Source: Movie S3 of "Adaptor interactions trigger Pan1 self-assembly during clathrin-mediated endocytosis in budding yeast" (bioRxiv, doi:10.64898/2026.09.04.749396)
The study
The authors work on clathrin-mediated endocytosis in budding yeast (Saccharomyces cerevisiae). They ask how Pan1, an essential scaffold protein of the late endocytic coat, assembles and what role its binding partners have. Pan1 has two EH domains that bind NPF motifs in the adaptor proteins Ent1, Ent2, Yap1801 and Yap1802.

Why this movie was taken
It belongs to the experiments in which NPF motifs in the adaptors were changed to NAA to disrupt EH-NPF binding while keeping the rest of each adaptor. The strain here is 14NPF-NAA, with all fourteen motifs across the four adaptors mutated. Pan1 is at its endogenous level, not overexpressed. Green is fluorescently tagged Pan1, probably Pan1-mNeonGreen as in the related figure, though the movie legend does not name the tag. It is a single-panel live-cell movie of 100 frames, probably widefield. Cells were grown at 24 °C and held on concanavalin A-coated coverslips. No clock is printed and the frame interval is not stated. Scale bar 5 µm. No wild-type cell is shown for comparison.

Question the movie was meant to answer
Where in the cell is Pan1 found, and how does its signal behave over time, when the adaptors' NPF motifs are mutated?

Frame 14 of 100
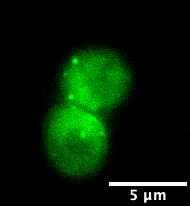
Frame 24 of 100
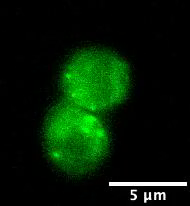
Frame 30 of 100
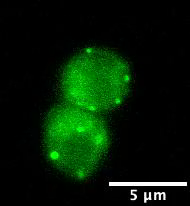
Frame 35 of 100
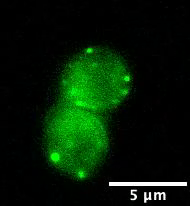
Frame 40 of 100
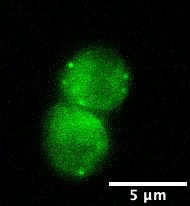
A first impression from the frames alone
A flickering, apparently subcortical Pan1 site jumps to the brightest assembly in either cell, wanders, then collapses. Seen: a weak spot is present at 17 and 24, nearly doubles at 25, becomes larger and brighter than any edge coat by 26-35, wanders, shrinks by 37 and is gone at 40. Read off the sheets, it and its weak precursor sit roughly 0.3 µm inside the line where coats form on this edge (frames 1 and 87-96), which the notes do not state. Inference: the precursor may already have been a cortex-associated condensate below the membrane, not a coat, that then fused with or captured more Pan1. Known: Ede1-rich endocytic condensates can form when adaptor contacts are disturbed and can be handled by autophagy. Loss over about three frames without an inward track could be dissolution, a pulse of kinase-driven disassembly, or focus loss.

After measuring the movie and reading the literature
Short-lived bright Pan1 cluster near the cell edge
In one yeast cell whose endocytic adaptors can no longer bind the scaffold protein Pan1 normally, a faint Pan1 spot near the cell edge brightened sharply between two frames, became the brightest Pan1 cluster in the movie, shifted position and vanished within a few frames, but one plane and one colour cannot tell a condensate from an unusual endocytic site.

One object in one cell is the whole sample, and the tests that would identify it (z-stacks with a membrane marker, Abp1, Ede1, FRAP, wild type) cannot be run on this movie.

Pan1 normally builds the late endocytic coat at the plasma membrane. With all fourteen adaptor NPF motifs mutated, the authors report fewer cortical Pan1 sites and extra cytosolic condensates. In their Movie S3 a weak spot appears at frame 15 near the lower-left edge, brightens sharply at 25, peaks at 33 and is gone at 39. It is the brightest of 42 tracks. Its 24-25 rise is the largest of 441 steps in absolute terms but not in proportion: others rise two- to threefold. Clipping makes the values approximate.

Three features favour a loosely tethered assembly. The spot narrows as it dims, which suggests loss of material. It moved 337 nm along the edge in one frame; 6 of 220 isolated steps match that, all by spots in the cell interior. It made almost no final inward step, unlike 18 of 20 coat-like tracks. Its weak precursor lay 0.17-0.31 um deeper than two coats at similar angles, as the first reader said, but the bright phase only 0.02-0.18 um deeper, and other edge definitions give smaller offsets.

Other measurements count against it. The bright phase lasts 14 frames and coats last a median of 13. Two of 20 coat-like tracks also lack the inward step, and 4 of 41 other tracks are as wide. Track ends cluster at 38-41 (7 of 38, chance 0.07), and sharp upper-cell spots are absent at 25-26, so focus may have shifted at both the rise and the loss. The 'flicker' before 25 itself looks like axial movement. A compound endocytic site and a focus effect therefore remain open.

The paper reports condensates in this strain and, under overexpression, fusion, fission and dissolution with Abp1. Fig. 6E appears to show this cell pair but marks another spot; Fig. S5A shows Ede1 bodies beside the edge in the same mutant. Adaptor deletion was known to give long-lived, usually membrane-associated Ede1 condensates containing Pan1. What remains new is only that one such object, if it is one, lasted 24 frames, roughly 50 s if coats last 29 s (inference). What joined at 25, and what removed it, is untested.

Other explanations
1. Bright or compound endocytic site (two overlapping or successive coats). About 0.33. For: bright phase 14 frames against a coat median of 13; bright-phase depth close to coats; fast loss; 2 of 20 coat-like tracks also lack an inward step. Against: about 3 times coat flux, width over 500 nm, 0.3 um move along the edge, deeper precursor. Needs Abp1; not in the movie.
2. A pre-existing larger assembly entering and/or leaving focus. About 0.2. For: defocus-like broadening at 19-20 and 23; sharp upper-cell spots fall to 0 at 25-26, then 5-7 at 31-37; correlation dip at 28 with about 0.8 px drift; 7 of 38 track ends at 38-41. Two comparison spots kept only part of their signal at 39 (5346 of 8244; 4459 of 5510) and were nearly gone at 41. Against: width does not fall at the rise, flux rises eight more frames, and the spot narrows as it goes. Needs a z-stack.
3. Autophagy. Under 0.02; no marker, no track to the vacuole.
4. Noise, bleaching correction or compression. About 0.01; sustained over 24 frames.
Ark1/Prk1-driven disassembly is a possible mechanism within the best explanation or rival 1; untested.

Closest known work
Nearest, opened by passages: PMC9064294 (Kozak and Kaksonen 2022). Same: losing adaptors (yap1801 yap1802 apl3 deletions) gives Ede1 condensates brighter than endocytic sites, usually at the plasma membrane, also away from it, containing Pan1, with fission, fusion and transient Abp1. Differs: deletion not NPF mutation, Ede1 label in time-lapse, individual condensates up to 1 hour. Left as new: only the brief rise and loss (24 frames) of one endogenous-level Pan1 object.
PMC4775215 (opened by passages): unphosphorylated Pan1 gives lasting Pan1/actin clumps. Differs: persistent, with endocytic compartments.
PMC5559269 (opened by passages): cytoplasmic WASP-myosin puncta with actin comets. Differs: other proteins.
PMC8628263 (opened by passages): Pan1 and epsin actin-binding domains in vesicle transport; different phenotype.
PMC11451990 (not opened): AP180 and FCHo recruit Ede1.
Autophagy of Ede1 condensates: recalled, not returned by search; an untested lead.

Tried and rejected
Stage drift as the cause of the 26-28 move: rejected, 0.5 px or less. Bleaching: corrected, mean stays about 71-82. Duplicated frames: none by frame differences. Incoming particle at 24-25: none seen.
Corrected since the first draft: (a) I had put large coat steps down to linking swaps; a check shows 6 of 220 isolated steps reach 337 nm, so that was wrong, though all six lie in the cell interior. (b) I had called the 0.3 um depth unsupported; a check supports 0.17-0.31 um for the precursor only. (c) I had rejected global focus loss at 36-39; with track ends clustered at 38-41 it is only less likely.
Some hand-entered tracks in a check mis-centred at first; only rows that locked on were used.

